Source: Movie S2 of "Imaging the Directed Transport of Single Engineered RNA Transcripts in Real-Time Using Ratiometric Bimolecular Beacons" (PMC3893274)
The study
The authors put synthetic oligonucleotide probes (RBMBs) into living HT1080 human fibrosarcoma cells by microporation. The cells stably express a GFP RNA with 96 tandem copies of the probe's target site in its 3′-untranslated region. The authors film the labelled RNA and analyse its motion.

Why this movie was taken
It is one of three similar representative movies (S1 to S3) of untreated cells expressing the engineered RNA. The single greyscale panel should be the probe's CF640R reporter dye, which is quenched until the probe binds its target; up to 96 probes can bind one RNA, so a discrete bright spot is read as one transcript. GFP itself is not the signal. Wide-field imaging, 100× oil objective, 37°C, typically 1 to 2 h after seeding, under continuous illumination, about 3.6 frames per second. The printed clock runs from 00:00 to 00:41 (min:s). Scale bar 10 µm. According to the caption, a white arrow marks one transcript.

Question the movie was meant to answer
Can individual RNA transcripts be seen and followed over time in living cells, and how does each one move, if at all?

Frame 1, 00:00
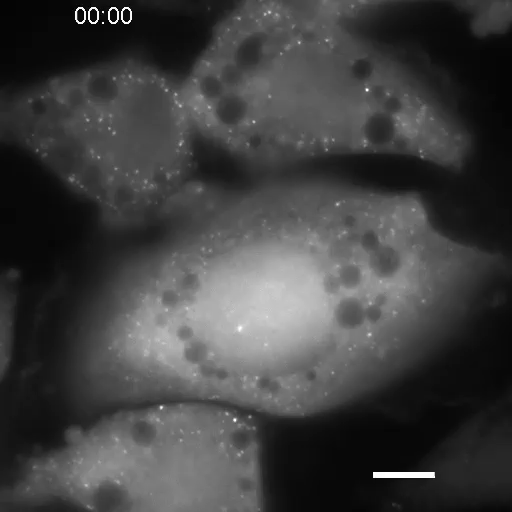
These HT1080 fibrosarcoma cells transcribe a GFP mRNA whose 3′-UTR carries 96 probe-binding sites, so a single transcript can collect enough unquenched CF640R to stand out as a point. Such an mRNA is normally made in the nucleus, packaged with proteins, exported through nuclear pores and translated in the cytoplasm. From other work, cytoplasmic mRNPs may diffuse, be corralled by crowded cytoplasm, tether to cytoskeleton or membranes, or ride motors along microtubules. The film asks which of these each RNA does; one still frame cannot tell.

At the start, the cells already hold many labelled RNAs, mostly as separate points in the cytoplasm, with many around the nucleus and others out toward the cell edges. The nuclei of the two upper cells contain few points, which fits transcripts that have largely been exported. The central cell has a diffusely bright nuclear region, probably incompletely quenched free probe plus out-of-focus light from the cell's thickest part. One intense spot lies over that nucleus; it could be a transcription site with several nascent RNAs, an RNA cluster, or a cytoplasmic particle above or below it. Round bodies in the cytoplasm exclude the probe, probably vacuoles or lipid droplets, and limit the space open to RNA.

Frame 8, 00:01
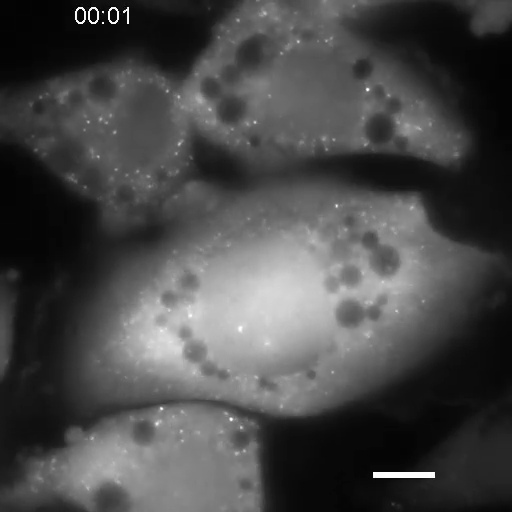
Most of the bright, trackable RNAs stay close to where they were over these roughly two seconds. A free particle the size of an mRNP in dilute cytosol could wander well over a micrometre in that time, so these are probably held by crowding or by attachment to cytoskeleton or membranes. The bright spot beside the vacuoles in the upper right cell and the intense spot over the central nucleus barely shift. The latter's steadiness fits a chromatin-anchored transcription site, but a tethered cytoplasmic RNP would look the same.

One bright RNA near the upper margin of the bottom cell behaves differently: it is nearly still at first, then slips sideways by about half a micrometre within the last second. A brief motor step, a release from tethering or a drift of local cytoplasm could each explain this.

Fainter points in the central cell rearrange, but a slight focus shift, which also sharpens the nuclear borders, means their coming and going cannot be read as RNA movement or probe binding.

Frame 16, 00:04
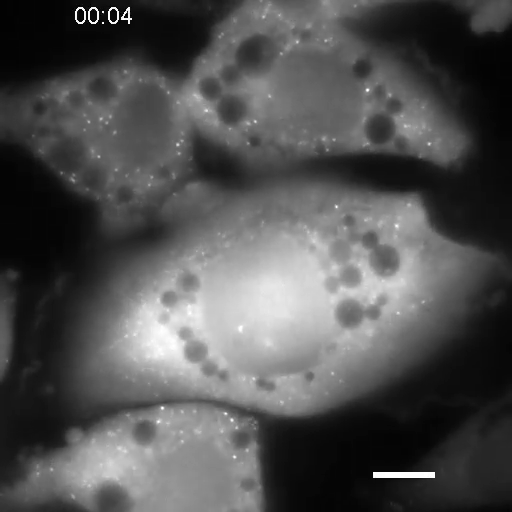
Most RNAs remain confined rather than transported over these three seconds. The cluster beside the nucleus of the upper left cell keeps its arrangement, and the bright RNA beside the vacuoles in the upper right cell holds its place. Persistent confinement makes attachment or tight corralling more likely than a chance pause in free diffusion, though this interval is short.

The RNA that slipped sideways in the bottom cell does not continue as a run. It stays within about 0.2 µm of its new position for the whole interval, while a second labelled RNA sits about 1.5 µm away, close to the side vacuole. A single slip followed by a firm hold fits a brief release and recapture, or a short motor step, better than sustained motor transport.

The intense spot over the central nucleus and its fainter neighbour both stay fixed, still compatible with chromatin-anchored transcription sites. The diffuse probe signal between the points is rising in all the cells, while most points do not brighten. That is a change in the unbound or unresolved probe pool, or in focal depth, and is not evidence of new RNA.

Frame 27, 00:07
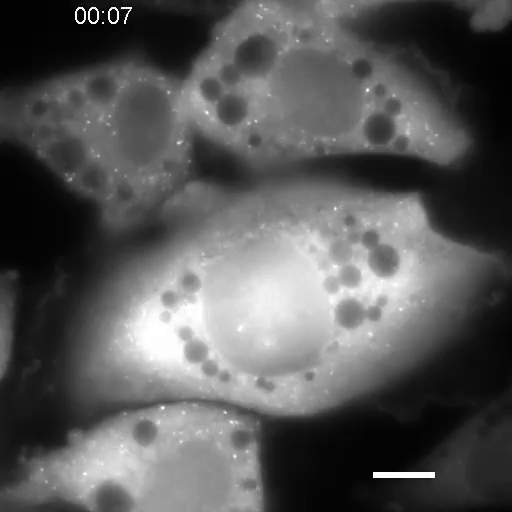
Most bright RNAs are still held locally, and none makes a convincing long run over these three seconds. The RNA at the upper margin of the bottom cell and the one beside the vacuoles in the upper right cell remain in place, while points in the upper left cell's perinuclear cluster shift only slightly within the group. That is what RNPs tethered to, or caged by, a flexible cytoplasmic network would do.

The central cell's perinuclear cytoplasm has caught up with its nucleus in diffuse probe signal, and the nuclear border is crisper as a result. Since the start, cytoplasmic signal has risen by roughly 35–60% in the cells, against 20–25% over nuclei, while a typical bound RNA has not brightened. A stronger lamp would lift both. Probe losing its quenching under continuous light, or being released from a compartment, could raise the free pool; a shift of focus away from the cell's underside probably contributes, although vacuole borders do not sharpen. None of this shows new transcripts.

The intense nuclear spot and its neighbour stay put and remain visible as the nuclear outline clears, modestly favouring a position inside the nucleus, perhaps at transcription sites.

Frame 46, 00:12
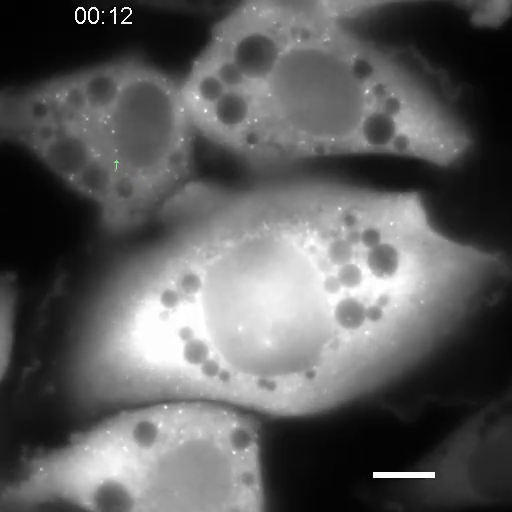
One RNA in the upper left cell now travels, the first convincing directed movement in this film. The marked transcript becomes visible just below the nucleus at about 00:09, then skirts it from its lower end onto its flank, covering nearly 4 µm in about 3 s. It keeps one general heading, moving at about 1.7 µm/s for the first two seconds and then slowing almost to a stop. That speed, persistence and deceleration fit an RNP carried by kinesin or dynein along a microtubule passing the nucleus. Neither motor nor track is labelled, so hitchhiking on a vesicle or an unusually persistent diffusive excursion remains possible.

Another labelled RNA close to the lower end of the nucleus, which the traveller passes within about 2 µm, stays where it is, as do the RNAs clustered beside the nucleus, so bulk cytoplasmic flow is an unlikely cause. Neighbouring transcripts can therefore be in different states, most held and a few moving.

In the central cell, both nuclear spots stay anchored. The one that was brighter has lost about half its contrast since the start and now only matches its neighbour, probably through bleaching or defocus, which says little about transcription.

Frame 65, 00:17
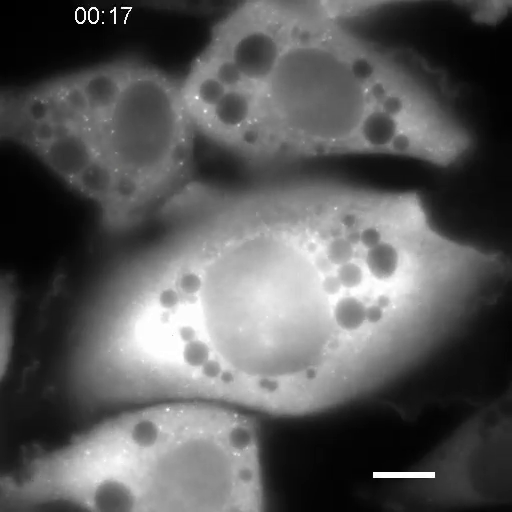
The fast run in the upper left cell has ended, and the transcript is now held. Its arrow is removed by 00:15, but the RNA itself remains visible beside the nuclear flank to the end of the interval, staying within about 0.7 µm over some five seconds and edging slightly back the way it came. So the same molecule has switched from directed travel to confinement. From other work, cytoplasmic mRNPs often alternate short motor-driven runs with pauses. Motor detachment followed by capture on a tether would do this, as would a motor stalled on its track.

Most other bright RNAs remain local. The one beside the vacuoles in the upper right cell is still there, while the one at the upper margin of the bottom cell shifts by only about half a micrometre. Some small probe-excluding bodies shift by similar amounts, suggesting that part of this jitter is the cytoplasm itself moving, with RNAs carried along.

The originally intense spot over the central nucleus has now faded to about the level of its neighbour, or below it; neither travels. Bleaching or focus change could explain that, so it does not show transcription stopping.

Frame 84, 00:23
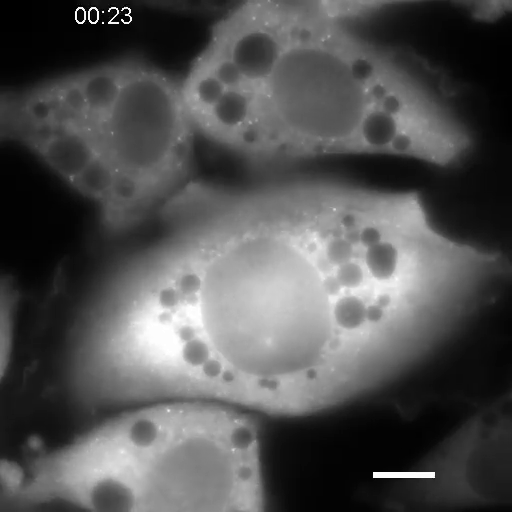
Most RNAs remain held in place, and no transcript makes a run I can follow. The formerly travelling RNA stays beside the nuclear flank of the upper left cell until about 00:20, then becomes too faint, having been held for roughly eight seconds after its run. The bright RNA at the upper margin of the bottom cell stays within a few tenths of a micrometre over about six seconds. Such hold times favour tethering or tight caging, and directed transport looks like a rare, brief state.

The bottom cell is blebbing at its tapered outer end. One rounded, probe-filled body widens from about 2 to 4 µm between 00:18 and 00:23, and a second, about 2.5 µm across, appears from about 00:20. Blebs form when cytoplasmic pressure pushes membrane off the actin cortex (PMC13083957). Incomplete spreading or light stress could trigger them here; nothing in the film tells which.

In the central nucleus, the originally intense spot has nearly vanished, while its initially fainter neighbour persists in place. Perinuclear probe signal dims as expected from bleaching, so fewer visible points need not mean RNA decay. A point flickers over a large vacuole beside this nucleus from about 00:20, perhaps an RNA passing above or below it.

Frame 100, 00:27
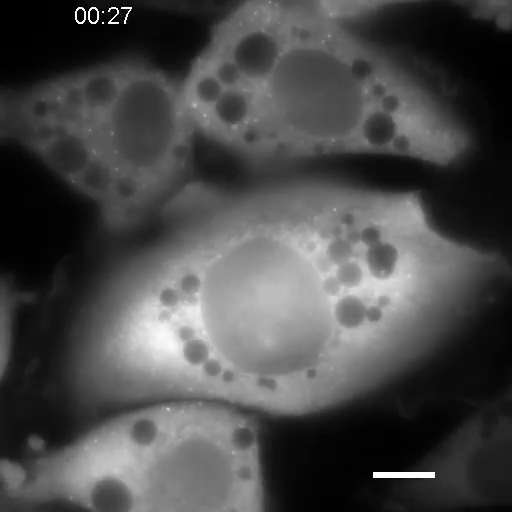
The cell at the left margin pushes out a bleb. A small bulge leaves its edge at about 00:24 and reaches roughly 3 µm from the cell by 00:27 as a probe-filled bud still joined to the cell body. Growth from the edge within seconds fits cytoplasm flowing into membrane that has come off its cortex, and refocusing of something already there does not explain it well. The rounded bodies at the bottom cell's edge persist with little change.

Most of the RNAs I can recognise are still held locally over these four seconds, and none makes a run I can follow. The bright RNA at the upper margin of the bottom cell returns to within about 0.2 µm of its earlier position. It has now spent roughly ten seconds in one small area, so a tether or tight cage looks more likely than a chance pause in diffusion.

Near the vacuole at that cell's side edge, several RNAs rearrange within a micrometre or two, probably exploring a narrow space between vacuole and membrane. The point over the central cell's large vacuole still flickers until about 00:25; an RNA above or below the vacuole would look like this in wide-field imaging.

The remaining central nuclear spot stays fixed but is fainter, with cytoplasmic signal also declining, as bleaching predicts.

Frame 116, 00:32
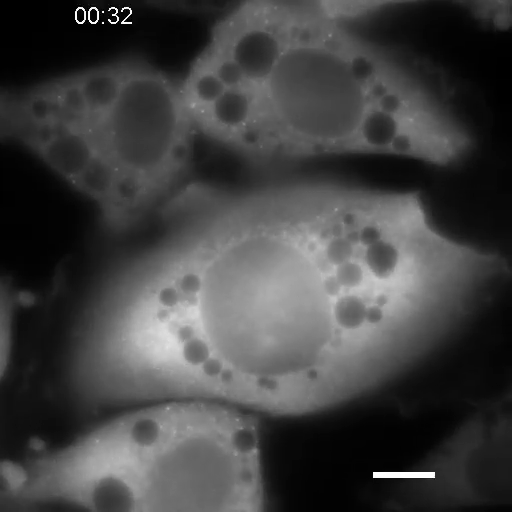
The left-margin cell's bleb rounds up. Between 00:27 and 00:30 the bud swells into a sphere nearly 3 µm across, then holds that size beside the cell. Expansion over several seconds followed by a stable size is how a pressure-driven bleb behaves once its membrane stops expanding; whether a new cortex has formed inside cannot be seen.

Most RNAs I can recognise remain held locally, and again I can follow no long run. The bright transcript at the bottom cell's upper margin stays within a few tenths of a micrometre throughout, although it is dimming. The RNA beside the vacuoles in the upper right cell also keeps its place after more than 30 s, moving less than a micrometre in that time, so a tether or tight cage is a far better explanation than a chance pause in free diffusion.

RNAs around the bottom cell's side vacuole keep rearranging within a micrometre or two. That vacuole itself shifts by up to half a micrometre, so moving cytoplasm probably carries some of them. Over the central cell's large vacuole a point now shows only fleetingly.

The remaining central nuclear spot is fixed but increasingly diffuse, and perinuclear signal keeps falling, consistent with bleaching and some focus change.

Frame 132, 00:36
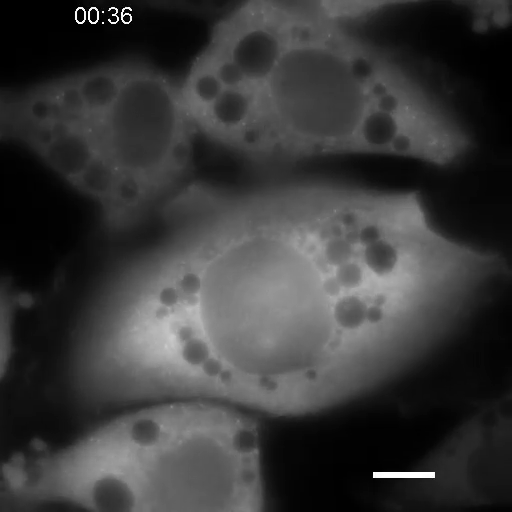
Most RNAs I can still recognise remain locally held over these four seconds, and none makes a run I can follow. One near the lower end of the upper left cell's nucleus keeps its position, again favouring a tether or tight cage. The RNA beside the vacuoles in the upper right cell is much dimmer but has not left its site, and the one at the bottom cell's upper margin can still be found within about 0.7 µm of where it was. Other RNAs around that cell's side vacuole are too faint to match one by one. Dimming at a fixed place is what bleaching does to a tethered RNA.

In the central nucleus the originally intense spot briefly shows again at its old position for about two seconds around 00:34, then sinks into the background. A labelled site that stays put and drifts in and out of focus fits this better than a new RNA crossing the focal plane. Its neighbour remains anchored but keeps fading.

Blebs persist on the bottom and left-margin cells, and another rounded body emerges at the edge of the cell in the upper right corner. Blebbing on separate cells could reflect light stress or unfinished spreading; no stress reporter is present to decide.

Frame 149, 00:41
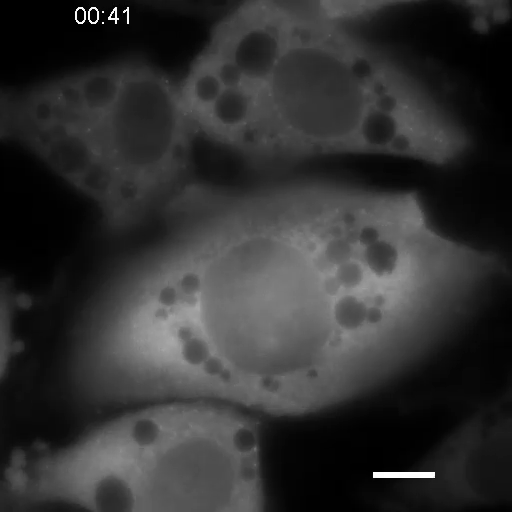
The left-margin cell pushes out a second bleb. From about 00:37 a bulge grows at its edge, and by 00:41 it is a bud about 2.4 µm across, joined to the cell by a neck. Its outgrowth from the margin makes a true protrusion more likely than a focus effect.

Most RNAs that can still be recognised remain held locally, and none makes a followable long run. The RNA beside the vacuoles in the upper right cell is at the same site as at the start, faint but continuous for the whole 41 s. The one at the bottom cell's upper margin has crept only about 1.6 µm in that time.

The exception is local: a point reappears over the large vacuole beside the central nucleus, wanders by roughly a micrometre toward the vacuole's edge over about two seconds, then is lost. An RNA exploring the thin cytoplasm above or below the vacuole would do this; a particle inside it is not excluded.

Over the central nucleus, neither site ever travelled while visible, as chromatin-anchored transcription sites or tethered RNPs would behave, but only a diffuse trace of the later-brighter one remains as bleaching continues.

Overall, single RNAs can be followed for seconds, a few for the whole film: most are confined, with one convincing directed run, probably motor-driven.

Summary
These HT1080 cells make a GFP mRNA that can bind up to 96 probes, so a single transcript can appear as a point. At 00:00, points lie mostly in the cytoplasm, as expected for exported mRNA, with few over the upper cells' nuclei. Most trackable RNAs then hover within a few tenths of a micrometre to about a micrometre, probably tethered or caged by cytoskeleton, membranes and vacuoles. One RNA in the bottom cell slips about half a micrometre at 00:01 and stops. The marked RNA in the upper left cell travels nearly 4 µm along the nucleus in about 3 s from 00:09, at about 1.7 µm/s before slowing, and is then held in place until it becomes too faint at about 00:20. Confinement elsewhere continues to 00:41. Diffuse probe signal rises until about 00:12, most in the cytoplasm, then falls with bleaching; many points dim from early on, so their loss does not show RNA decay. From about 00:18, cells at the edges of the field push out probe-filled blebs.

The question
Largely answered. Discrete points consistent with single RNAs can be followed in living cells, usually for seconds. Two bright ones last the whole 41 s: the one beside the upper right cell's vacuoles stays within a micrometre, and the one at the bottom cell's upper margin creeps about 1.6 µm. One RNA makes a directed run (00:09–00:12), probably motor-driven, though no motor or track is labelled, and the same RNA is then confined. So states differ between neighbouring RNAs and change within one RNA, and directed transport looks rare.

The film does not show how every RNA moves. Fast diffusers may blur away at 3.6 frames per second, crowding makes many matches uncertain, and bleaching ends tracks. Point brightness alone does not prove one transcript each.

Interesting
1. Two fixed spots lie over the central nucleus. The one that starts brighter fades below its neighbour from about 00:13 and is nearly gone by 00:23, then shows faintly at the same place around 00:34; the neighbour persists longer, ending as a diffuse trace. They may be transcription sites, with nascent RNAs bound to probe before export. Confidence is low to moderate, because wide-field imaging cannot exclude RNPs above or below the nucleus. Test with DNA FISH for the transgene, confocal stacks and a transcription inhibitor.

2. Average probe signal rises about 45% in the first 12 s, more in cytoplasm than nuclei, while a typical point does not brighten. The other two films in this series also brighten early, so it probably follows the start of illumination. Free probe may lose its quenching or escape a compartment under light; focus may contribute. Confidence is moderate for the rise, low for the cause. Test with the probe's reference dye, lower light doses and cells lacking the target.

3. Rounded buds grow from the bottom cell's outer end (from 00:18) and twice from the left-margin cell (00:24–00:30 and 00:37–00:41), reaching about 2.5–4 µm. They are most likely blebs; confidence is moderate to high for protrusion, low for illumination stress versus incomplete spreading as cause. Test with a membrane marker, lower light doses and unlabelled controls.

